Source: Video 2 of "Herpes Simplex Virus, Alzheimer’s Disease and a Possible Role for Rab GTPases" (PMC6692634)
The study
A perspective on herpes simplex virus, membrane trafficking and Alzheimer's disease, with new experiments in which membrane vesicles purified from PC12 cells (a rat neural-type line) are injected into the freshly dissected giant axon of the squid Loligo pealei to test their transport.

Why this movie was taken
It is a cropped view of a larger recording (Video S1), made on the retrograde side of the injection site (towards the axonal nuclei). Red: PC12 endosomes from a sucrose-gradient fraction, labelled according to the methods with the membrane dye DiI. Green: co-injected fluorescent beads, de-activated with glycine as inert controls. The grey background is not explained. Single panel, confocal, 40x water-immersion lens. The methods give 4 s intervals in sessions of 100 frames; this file has 99 frames. No clock or scale bar is visible, and the axon's orientation in the frame is not stated.

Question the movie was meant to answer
Do the injected vesicles move inside the axon, and if so in which direction and manner, compared with the beads?

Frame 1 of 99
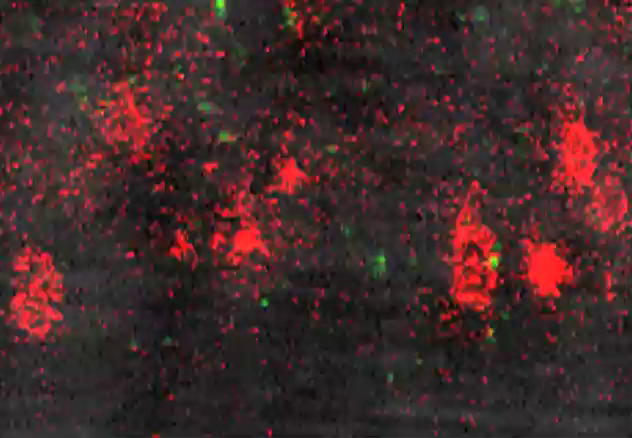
The squid giant axon is one huge cylinder of cytoplasm, and PC12 endosomes and inert beads have been injected into it as foreign cargo. Its microtubules normally run lengthwise with uniform polarity, so kinesins haul membrane toward the synapse and dynein hauls it toward the cell bodies. An endosome can bind these motors through Rab GTPases, their effectors and adaptors on its surface. A glycine-blocked bead should lack such receptors, so it reports drift, diffusion and axoplasmic flow. The experiment asks whether squid motors will engage rat membranes, and which way they pull on this retrograde side of the injection.

At the start, DiI-labelled membrane is present in two forms: scattered puncta, denser in some parts of the axoplasm than others, and several much larger patches. Some patches are compact and saturated; others are lobed, with unlabelled gaps inside. The puncta are probably single endosomes or small groups, with some detector noise mixed in, and the patches are probably vesicles clumped before or after injection, although dye aggregates or DiI passed to squid membranes could look similar. Beads are few and mostly separate, with one touching a lobed patch, which does not establish binding. A single frame cannot show whether any motor is engaged.

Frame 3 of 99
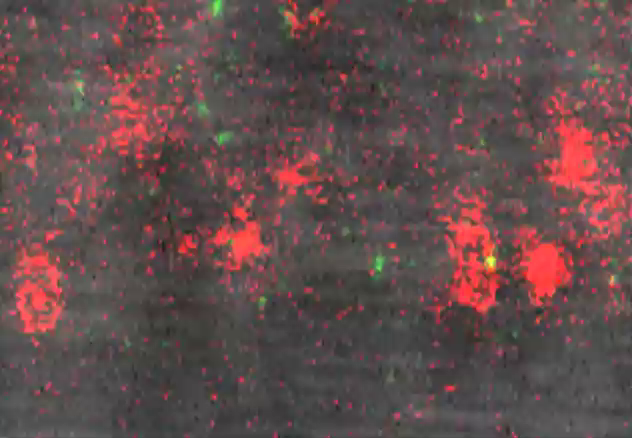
Over roughly 8 s, the axon transports none of its large DiI-labelled patches beyond a barely measurable creep. The compact patch, the lobed one and the others keep their places relative to each other, while the traceable beads all shift by about 0.2 µm in one direction, too little to stand out against a patch several micrometres wide. The axoplasm may therefore already be sliding slowly, and later displacement of membrane has to be judged against the beads rather than against the field. The patches are probably too large to slip quickly through the neurofilament-rich axoplasm, or carry too few working motors, or motors pulling in opposition; this interval cannot separate these.

The lobed patches change their gaps and edges without a consistent direction while the recording's brightness steps up, so I would not call it membrane remodelling. The bead beside one lobed patch stays with it, but since both barely move, this does not show attachment. Single puncta cannot be matched reliably between frames, so motor-driven runs among them remain possible.

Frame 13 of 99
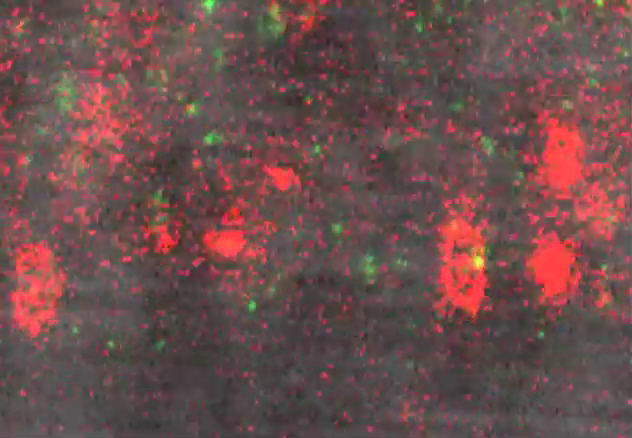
The axon's contents keep drifting slowly, and some membrane moves differently from the beads. Over about 40 s, most traceable beads shift by about 0.8 µm, away from the compact patch and toward the lobed one, and the lobed patch moves with them. The wider recording from which this view is cropped marks that direction as retrograde. Its background texture outside the injected column does not follow the beads, although one dense inclusion there does, so the axoplasm is probably sliding past its surroundings at about 0.02 µm/s rather than the whole specimen shifting. The bead on the lobed patch still proves no attachment, since free beads travel as far.

The compact patch instead steps about a quarter of its width against the beads, nearly all within one 4 s interval, widening its gap from the lobed patch, while the patch at the far end lags behind the drift. A diffuse cloud of puncta advances with the drift but roughly three times as far as nearby beads, although its edges are poorly defined. A uniform shift cannot produce all this. Motors pulling some membranes, tethering to the cytoskeleton or flow that varies with depth could; opposite directions on this side argue against a single retrograde response.

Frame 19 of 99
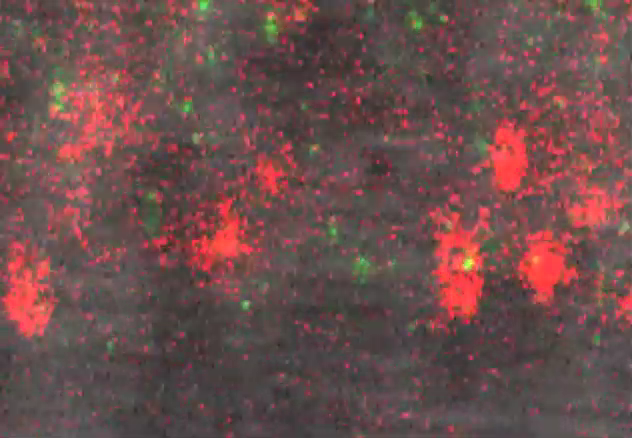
The axon now moves one large DiI-labelled membrane patch in a clearly directed way, the strongest evidence for transport so far. Over about 24 s, the patch alongside the compact one travels roughly one and a half of its own widths, about 4 µm, while traceable beads shift only about a seventh as far in the same direction. It starts quickly, almost stalls, then speeds up without reversing. The bead ahead barely shifts as the patch closes on it, so flow shared by both cannot explain the run.

The run follows the direction marked retrograde on the wider recording. In axons with uniformly oriented microtubules that is dynein's direction, so a squid dynein team is probably responsible, although no motor is visible here. The stall may reflect obstruction or motors briefly losing their grip; a fast local stream at another depth remains possible. Size alone therefore does not immobilise these patches, as I suggested earlier. The compact patch now drifts with the beads, so its earlier counter-movement has not persisted.

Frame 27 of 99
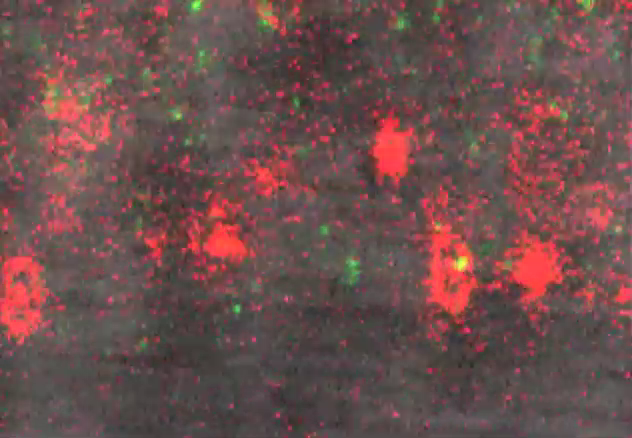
The axon keeps hauling the same membrane patch, which covers about three of its own widths in roughly 32 s, over ten times farther than the beads, and passes the lobed patch without reversing. The run is uneven: the patch slows while overlapping the bead that lay ahead, leaps forward as it clears it, then slows again. Such bursts suggest motors under a changing load, perhaps detaching and re-engaging, and the bead may or may not have caused the first slowdown.

The bead is the sharper test. The patch reaches it, covers it and leaves it behind, yet the bead moves only with the slow background drift. This weakens the local-stream explanation, although the two could lie at slightly different depths. It also shows that overlap need not mean attachment.

The compact and lobed patches merely drift with nearby beads, so pulling is selective, probably reflecting which membranes have recruited enough active motors or escaped tethering.

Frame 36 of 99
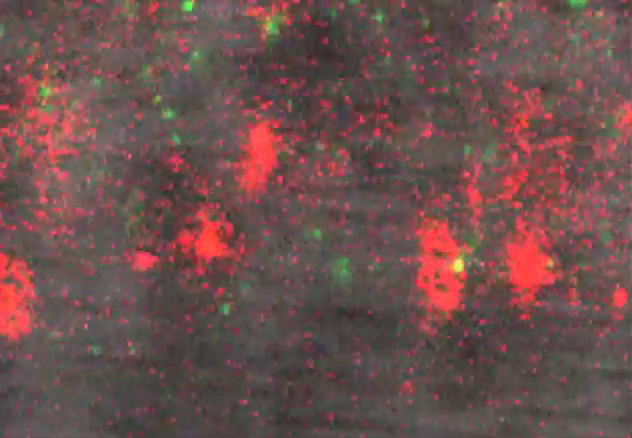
The axon keeps pulling the same membrane patch, now a continuous one-way run of about 90 s. In these 36 s it covers a further three to three and a half of its widths, roughly fifteen times the drift of nearby beads, along an almost straight path. That persistence fits a motor team following aligned microtubules. The patch nearly halts for one frame early on, then takes its largest step and settles to a steadier pace. No bead lies visibly in its way during this pause, so beads are not needed to explain the stalls; unseen cytoskeletal obstacles or motors detaching and rebinding are more likely.

The patch catches a small DiI-labelled cluster that has advanced little, and its slanted outline at the end probably includes that cluster. Overlap at different depths, collision or joining would look alike here; whether the cluster gets left behind will help decide. The compact and lobed patches, with the bead on the latter, still only drift, so transport remains selective.

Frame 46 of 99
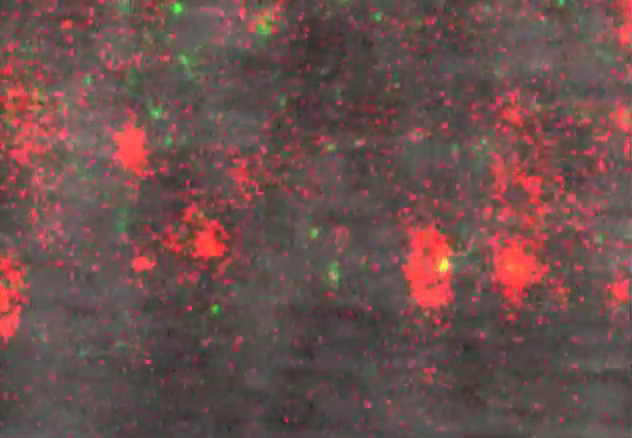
The axon tows the same membrane patch on, extending the one-way run to about 130 s, and the patch leaves the small DiI-labelled cluster behind. That cluster barely advances while the patch regains a compact outline, so the slanted end was overlap or brief contact, and I can drop joining. In 40 s the patch covers roughly three and a half of its widths, more than ten times the bead drift. It takes its longest step late, then slows, as expected of a motor team whose engaged number or load varies. It also covers a second bead and moves beyond it, and the bead keeps only the background drift.

A loose cluster of DiI puncta beside the lobed patch does the opposite. It travels about 4.5 µm anterograde over the same 40 s, passing the compact patch's flank while the beads drift the other way. Slow common drift cannot produce that; kinesin pulling some of the injected membrane probably can, although the cluster crosses a field of similar puncta and its identity is only probable. The membrane patch alongside the first run lags even the beads, probably because it is tethered or lacks enough active motors.

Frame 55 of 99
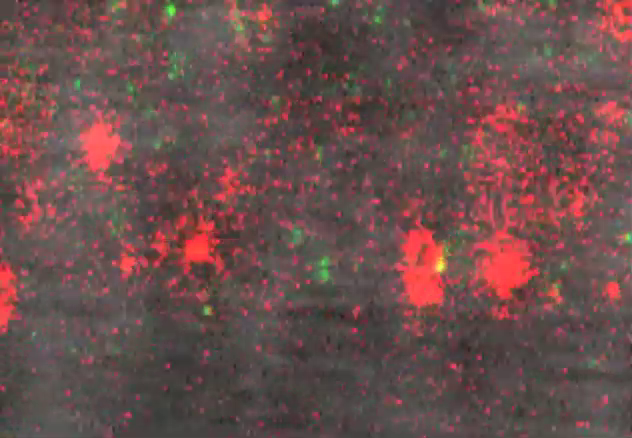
The axon's hold on the travelling membrane patch falters: the patch slows, nearly stops relative to the beads, then pulls ahead again. In 36 s it covers only about one of its own widths, against three and a half in the previous 40 s, still roughly three times the drift of nearby beads. Most of that distance comes in the first 12 s. For the next 16 s or so the patch moves no more than the beads, as if carried passively with the axoplasm, and then it resumes in the same direction. No bead blocks it, so too few engaged motors or an unseen cytoskeletal obstacle is the likelier cause. The patch never reverses or visibly breaks up.

Meanwhile the loose puncta cluster beyond the compact patch keeps going anterograde, about 3.7 µm against the drift, so its run has now lasted well over a minute. One patch halting retrograde while another cluster continues the other way is hard to explain by a single stream, and fits separate motor teams on separate membranes.

The membrane patch I called probably tethered now drifts with the beads, so its earlier lag was not lasting anchorage. The lobed patch and its bead also only drift.

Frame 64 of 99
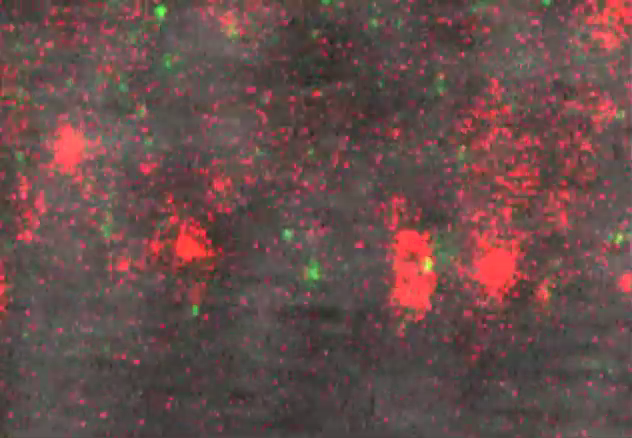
The axon now moves membrane in both directions, and one cargo turns round. The loose puncta cluster beyond the compact patch slows near the end of its anterograde run, barely advancing for about 28 s, then heads back retrograde about 1.5 µm in the last 8 s. A second, small compact patch still farther out creeps about 1 µm, roughly its own width, anterograde, while a bead near it drifts the usual way. Slow drift of the whole axoplasm cannot produce either. In other systems, kinesin and dynein on one vesicle are enough to give runs, pauses and reversals [PMC10662051], which is probably what the turning cluster shows, although it becomes diffuse as it turns and a local flow could contribute.

The long-running patch lurches forward in the first 8 s, stops for about 24 s, then steps on again, gaining about three-quarters of its width. In this stall the beads drift on while it holds its place, so it is not passively carried, as I suggested for the previous pause. It is probably held by a cytoskeletal obstacle or tether, or by opposing motors in near balance. The lobed and compact patches still only drift.

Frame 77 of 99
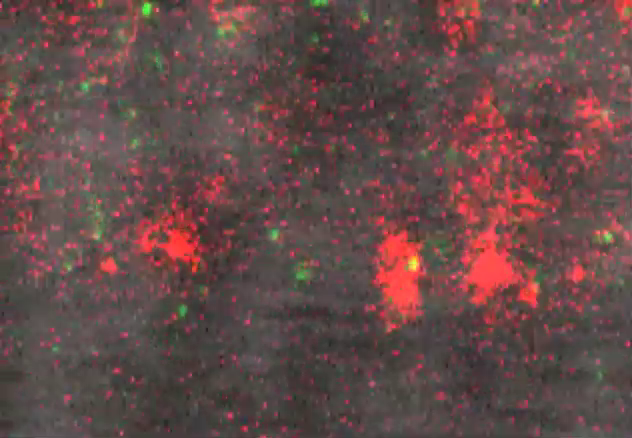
The axon releases the long-running membrane patch from its stall and hauls it out of view. After a slow start the patch speeds up, covers about one and a half of its widths in 36 s, and has crossed the edge of the field soon afterwards. It never reverses, so the stall was temporary, fitting a motor team that overcame an obstacle or regained working motors.

A second retrograde cargo now runs fast. A loose cluster of DiI-labelled puncta, on the far side from the patch's exit, advances about 12 µm in bursts, more than ten times farther than the beads. Its different timing favours a separate motor team, although local flow could carry a loose cluster.

The two cargoes that had moved anterograde beyond the compact patch have both turned retrograde. The puncta cluster finishes its return within the first 8 s, then settles into the drift. The small compact patch creeps, pauses, then jumps about 3.5 µm back within 8 s and afterwards keeps mostly to the drift. A turn by the same discrete patch strengthens the case for opposing motors on one membrane, with dynein's side suddenly taking over, though a passing disturbance could do it once. The large compact patch lags the beads, perhaps partly tethered.

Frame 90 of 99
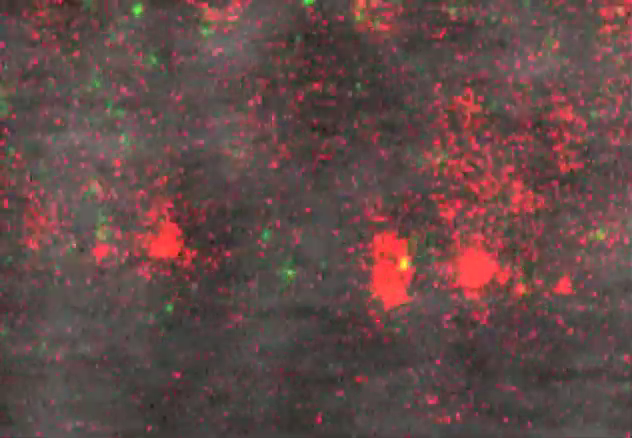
The axon still carries one membrane cargo retrograde far ahead of the drift, in a stop-and-go fashion. The loose DiI-labelled cluster, on the far side from the earlier patch's exit, covers roughly eight times the bead distance over these 52 s. It advances in a first burst of about 12 s, stands still for about 20 s, advances again for about 12 s and halts once more. During the long halt the beads keep drifting past it, so it is not simply carried by the axoplasm; motors losing their grip, or a cytoskeletal obstacle, fits better.

The small compact patch that jumped back earlier now gains little more than the beads, so its burst was brief. The puncta cluster that turned round also only drifts. The large compact patch keeps up with the beads, which weakens my suggestion that it was tethered. The lobed patch and its bead only drift.

The small patch beside the compact one fades within 8 s while a faint bead stays nearby. It probably left the focal plane or dispersed, and the bead was apparently not bound to it.

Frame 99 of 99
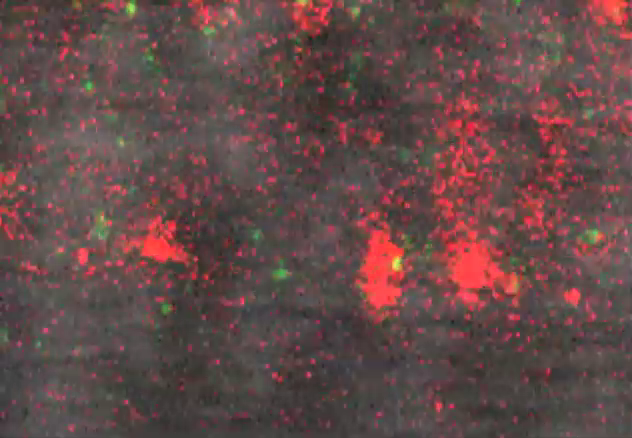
The axon is still moving injected membrane selectively, in bursts and in both directions. The loose DiI-labelled cluster that had been running retrograde along the field margin creeps for about 16 s, then surges, covering roughly seven to eight times the bead distance over these 36 s. It leaves behind one bead it overlapped and reaches another, while both beads only drift. That makes local flow a poorer explanation and fits a motor team that pauses and re-engages, though the cargo could lie at another depth.

A small patch beside the stationary patch nearest the retrograde edge steps ahead by about its own width within 8 s, leaving an adjacent bead, then drifts.

Beyond the compact patch, two small cargoes move anterograde again. The puncta cluster that had turned round earlier advances about 1.4 µm against the drift, and the small compact patch about 0.6 µm, partly sideways. Both had previously moved each way, so repeated switching between opposing motors is the likeliest reading, although a local disturbance could shift neighbours together. The large compact and lobed patches only drift. Selective, mainly retrograde membrane movement is well supported, with a smaller anterograde part.

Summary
The squid axon carries some injected DiI-labelled membranes much farther than inert beads, while most large membrane patches stay with a slow retrograde drift. Microtubule motors recruited to the rat membranes probably do the pulling, but neither motors nor microtubules are visible.

Beads drift steadily one way from the start, at about 0.02 µm/s, probably because the axoplasm slides. By 72 s (frame 19) one patch has begun a directed run, which continues without reversal. It crosses most of the field by 180 s, passing beads that merely drift. It then falters, stalls for about 24 s before 252 s (frame 64), resumes, and has left the field by about 304 s. It covers about 13 of its own widths, roughly 40 µm, by 252 s, some seven to eight times the bead drift. From about 252 s to 392 s a loose puncta cluster travels the same way in bursts, about 24 µm. Two small cargoes go the other way. One runs about 9 µm between frames 36 and 62, then turns back; the other creeps about 1 µm, then jumps back near frames 70 to 72. Both move anterograde again at the end. The large compact and lobed patches mostly drift.

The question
The movie largely answers this. Some membranes clearly move independently of the beads: between frames 19 and 46 one patch runs almost straight, covers two beads and leaves both behind. Movement is selective and uneven, with bursts and pauses, as frames 46 to 64 show. The wider recording from which this view is cropped marks the main direction as retrograde, and its legend describes two endosomes moving retrograde in a stop-and-go way. The movement is not purely retrograde, since two small cargoes go anterograde and turn. The largest step between frames, about 2.8 µm, gives about 0.7 µm/s at the stated 4 s interval, below the legend's figure of about 2 µm/s, so either the interval or that speed is uncertain. Without motor inhibition or depth information, motor transport remains the best explanation rather than proof.

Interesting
First, large patches from the same injection behave differently: one runs while the compact and lobed ones drift. They may differ in Rab and adaptor content or in tethering. I am confident of the difference, not its cause. Rab immunolabelling after tracking, or blocking particular Rabs, would test this.

Second, the running patch holds its place for about 24 s around frames 55 to 64 while beads drift past it, then resumes the same way. It was probably held by an obstacle, a tether or balanced opposing motors. I am fairly sure of the stall and unsure of the mechanism. Faster three-dimensional imaging with labelled microtubules, plus dynein or kinesin inhibition, could separate these.

Third, two small cargoes move anterograde, turn retrograde and move anterograde again, while nearby beads drift on. Kinesin and dynein on one vesicle can produce such runs and reversals without further regulators [PMC10662051]. I am confident of the counter-movement, fairly sure that the compact patch turned, and less sure of the loose cluster's identity throughout. Inhibiting each motor in turn, with membrane-coated control beads, would test it.

